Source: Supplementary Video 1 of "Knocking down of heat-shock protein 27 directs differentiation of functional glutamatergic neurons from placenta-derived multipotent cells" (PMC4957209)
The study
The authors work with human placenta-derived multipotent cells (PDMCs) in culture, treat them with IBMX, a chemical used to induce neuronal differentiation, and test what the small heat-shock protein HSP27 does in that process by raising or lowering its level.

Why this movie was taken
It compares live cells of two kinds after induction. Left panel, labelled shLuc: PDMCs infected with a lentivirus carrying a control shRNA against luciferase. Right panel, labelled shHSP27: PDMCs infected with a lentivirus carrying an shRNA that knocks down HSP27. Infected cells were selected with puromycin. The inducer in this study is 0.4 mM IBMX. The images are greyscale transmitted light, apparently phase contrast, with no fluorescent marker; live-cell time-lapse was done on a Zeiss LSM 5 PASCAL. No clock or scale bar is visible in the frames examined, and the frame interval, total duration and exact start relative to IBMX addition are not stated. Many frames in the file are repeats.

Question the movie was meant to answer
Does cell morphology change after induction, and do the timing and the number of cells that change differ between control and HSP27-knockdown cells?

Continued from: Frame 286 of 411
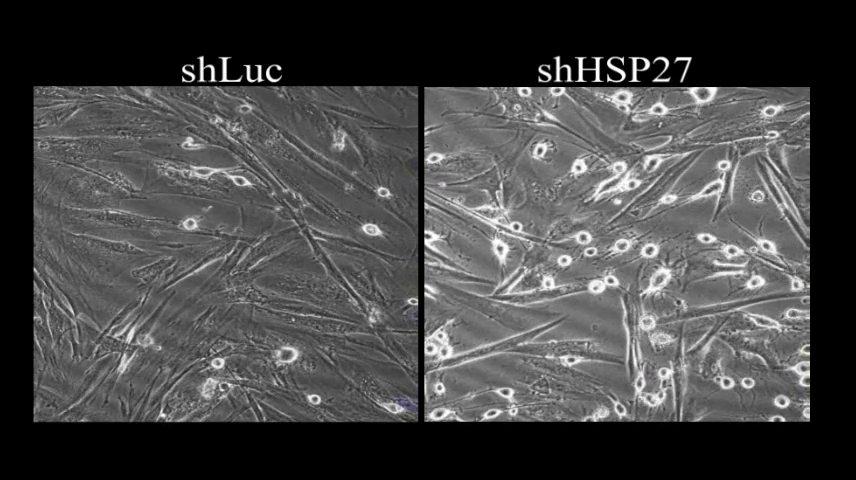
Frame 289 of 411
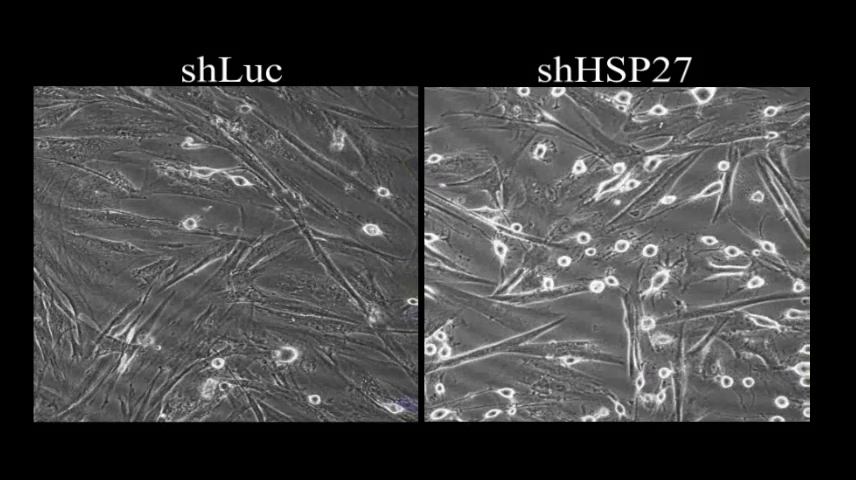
Neither culture clearly changes state over this very short step. No flat spindle in either layer converts to a compact body, and no compact cell clearly re-spreads, so the HSP27-depleted culture keeps its larger number of compact cells without adding to it. That whole panel darkens in this step, so slightly duller rims there are not a sign of death.

Among these cells, the spiky oval keeps its soma and its fringe of fine strands, so it probably remains anchored through retraction fibres. The round bodies in the central row also keep their bright rims, which fits cells that have finished retracting but have not ruptured. The body above the ragged remnant keeps its rim, and little of its balloon-like ring remains, consistent with a bleb that has collapsed. The lobed mass near the lower edge stays dull, as expected of a dying cell. The old dim ring by the right-hand spindles looks more compact and angular, which is probably passive collapse of a dead remnant. Control cells remain mostly spread and aligned. This pause adds no evidence for neurite growth or for a further effect of HSP27 loss.

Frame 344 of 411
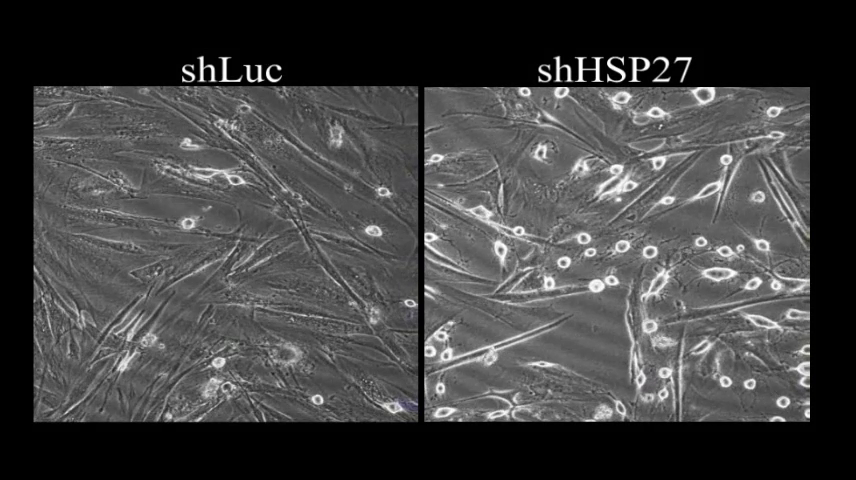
The HSP27-depleted layer resumes converting flat cells, and one retraction is abrupt. In the lower left, a broad, ragged sheet and the compact cell on its edge hold until late, then let go at their far end together. In one step the sheet snaps into a bright, crumpled mass; in the next it recoils to the neighbouring spindle as a lumpy cluster, the compact cell is left as a thin, tapered body, and bare substrate opens behind them. The lumpy cluster is therefore probably the collapsed sheet itself. Recoil toward the end that was still attached fits adhesions failing under stored tension, though neither is visible. By contrast, the strip below the star-shaped cell shortens stepwise into a thick oval with fine, branched arms. This is a strikingly neuron-like outline, but it formed by withdrawal and the arms are probably left-behind margins.

Retracted cells also keep failing. The spiky oval narrows gradually, and a compact cell in the upper layer turns ragged and dims late, perhaps dying. In the control, the large rounded lower cell loses its bright rim from midway and leaves a granular halo, making death likelier than mitosis. Most control cells remain spread.

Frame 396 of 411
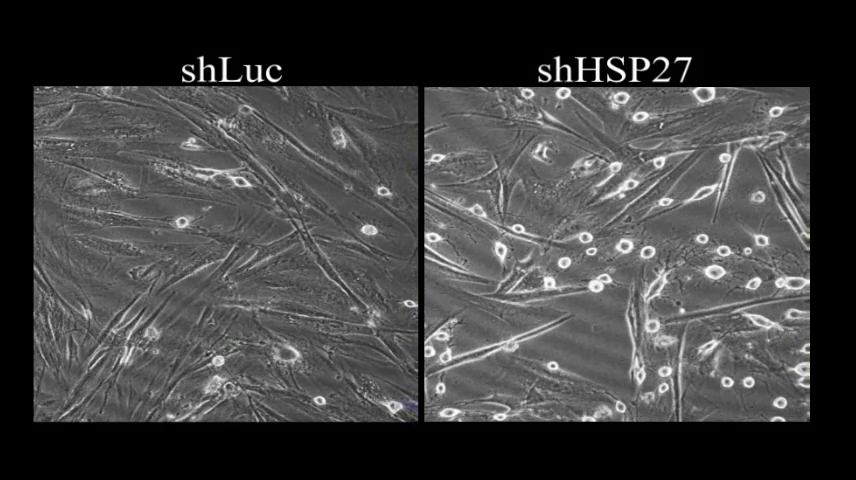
The HSP27-depleted cells keep rounding, and even the most neuron-like shape does not last. The thick oval with branched arms draws in both tapered ends, mostly in the first half of the interval, and ends as a nearly round body. Fine branched strands stay in place around it, supporting left-behind retraction fibres over neurites, probably as its last adhesions let go. At the right edge, another flat cell pulls in its broad margin stepwise, first to a bright-edged strip and then to a thick oval, so flat cells are still converting. The tapered body left by the lower-left collapse also contracts to a small bright ball, and near the top a cell withdraws its thin lobes.

The lumpy cluster beside the lower-left spindle swells, then shrinks and dims against it. This fits blebbing and death, though it may partly be re-spreading. The ragged upper cell first regains a compact, bright body, then flattens late into a wide, dull oval with bright inclusions; delayed death and re-spreading both remain possible.

In the control, a bright cell at right rounds up, and the large lower cell that had lost its rim partly regains it on one side, so it may not have died. Most cells remain spread and aligned. HSP27 depletion still shows more retraction, without stable neurite growth.

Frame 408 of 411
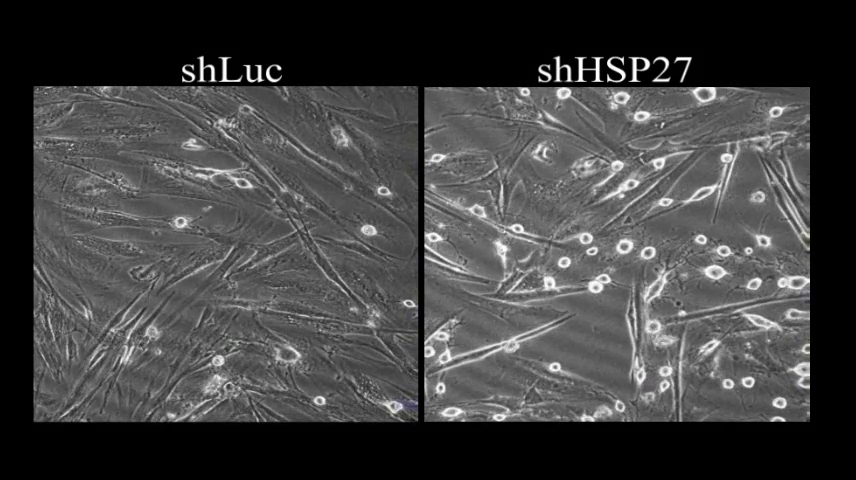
Both cultures largely hold their state as the movie nears its end, and the clearest event is the deterioration of one already-retracted HSP27-depleted cell. Left of centre, a smooth, teardrop-shaped body abruptly turns lumpy and ragged, then keeps that outline without re-spreading. The sudden loss of a smooth edge fits membrane blebbing and early death better than neurite formation, although renewed ruffling remains possible without a death marker.

Along the long spindle in the upper layer, a second thin, lens-shaped margin becomes clearer beside an existing one, probably a small lamella or lifting edge, while the spindle's right end thins. The round cells in the central row keep their bright rims, and the branched strands around them neither lengthen nor gain new cell bodies, which again fits retraction fibres.

Control cells stay mostly spread and aligned, with the same few compact bodies. The HSP27-depleted culture therefore still has more retracted cells, but the stable number here does not show more neuronal differentiation.

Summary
Placenta-derived multipotent cells begin as flat, aligned spindles and sheets, a shape such cells normally hold through stress fibres and adhesions. IBMX should raise cAMP, activate PKA and weaken that contractile system, though the movie shows no molecules. The same group's later protocol gives IBMX without serum (PMC8930865), so serum loss may add to the retraction if it was used here. There is no clock and only about 118 of the 411 frames are new images, so frame numbers give order only.

Both cultures change at the first new image (frame 4), and this first wave is at least as strong in the control. Some control cells then flatten again while others stay compact. HSP27-depleted cells pull away between frames 9 and 34, and by frame 94 many are compact, phase-bright bodies with short arms. After that the count roughly plateaus while fates diverge: some stay rounded, some briefly spread, bleb or ruffle, and from about frame 136 a few become lumpy or dim, probably dying. Flat cells still convert late, one sheet snapping back in two steps (frames 331 to 334), and gaps open in the layer. At frame 408 most control cells remain spread, while long spindles persist among the many compact HSP27-depleted cells.

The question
Partly. Morphology changes in both cultures, and clearly in more HSP27-depleted cells. An earlier onset is not shown, because the control responds in the first step too; what differs is that knockdown cells keep converting. By rough eye count, about 45 compact cells stand against about a dozen in the control at frame 94, and the contrast is similar at frame 408. A spot detector, which also picks up bright edges, puts the rise in the knockdown mainly between frames 9 and 34, with a plateau afterwards.

Attribution to HSP27 is weaker. The movie shows one field per condition, the panels differ in brightness and contrast, the HSP27-depleted field already holds more bright cells at frame 1, and the start relative to IBMX is unknown. The movie has no uninduced knockdown, rescue or neuronal marker. In later work, silencing HSP27 alone without inducer had little effect on the shape of these cells (PMC8930865), which fits a need for induction. The movie itself supports more retraction and rounding, not proven neuronal differentiation.

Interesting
First, most neuron-like arms seem to be left behind by retracting cells: the branched oval of frame 344 had rounded up by frame 396, leaving its strands in place. Neuron-like shape may therefore overstate differentiation. I am fairly confident. In other human stem cells, however, rounding comes before new neurites grow (PMC8187441), so the round cells could be an intermediate; no sustained regrowth is seen here. Longer filming with membrane and actin labels, βIII-tubulin staining and IBMX washout would test this.

Second, a few compact cells in both cultures later turn lumpy or dim, so bright-cell counts may mix converting with dying cells. Dimming alone is a poor death sign, because one HSP27-depleted cell regained its rim after frame 189 and one control cell partly did so after frame 361. HSP27 is thought to hold back procaspase-3, which the same group proposes must be activated for differentiation to begin (PMC8930865), so caspase activity here could mean conversion, death or both. I am unsure. Live caspase-3 and membrane-integrity dyes, with and without a caspase inhibitor, would separate them.

Third, long spindles survive beside fully rounded neighbours in the HSP27-depleted culture at frame 408. They may have weaker knockdown, stronger adhesions or a different differentiation state. The resistance is clear but its cause is a guess. Staining single cells for HSP27, paxillin and actin after tracking would separate these.

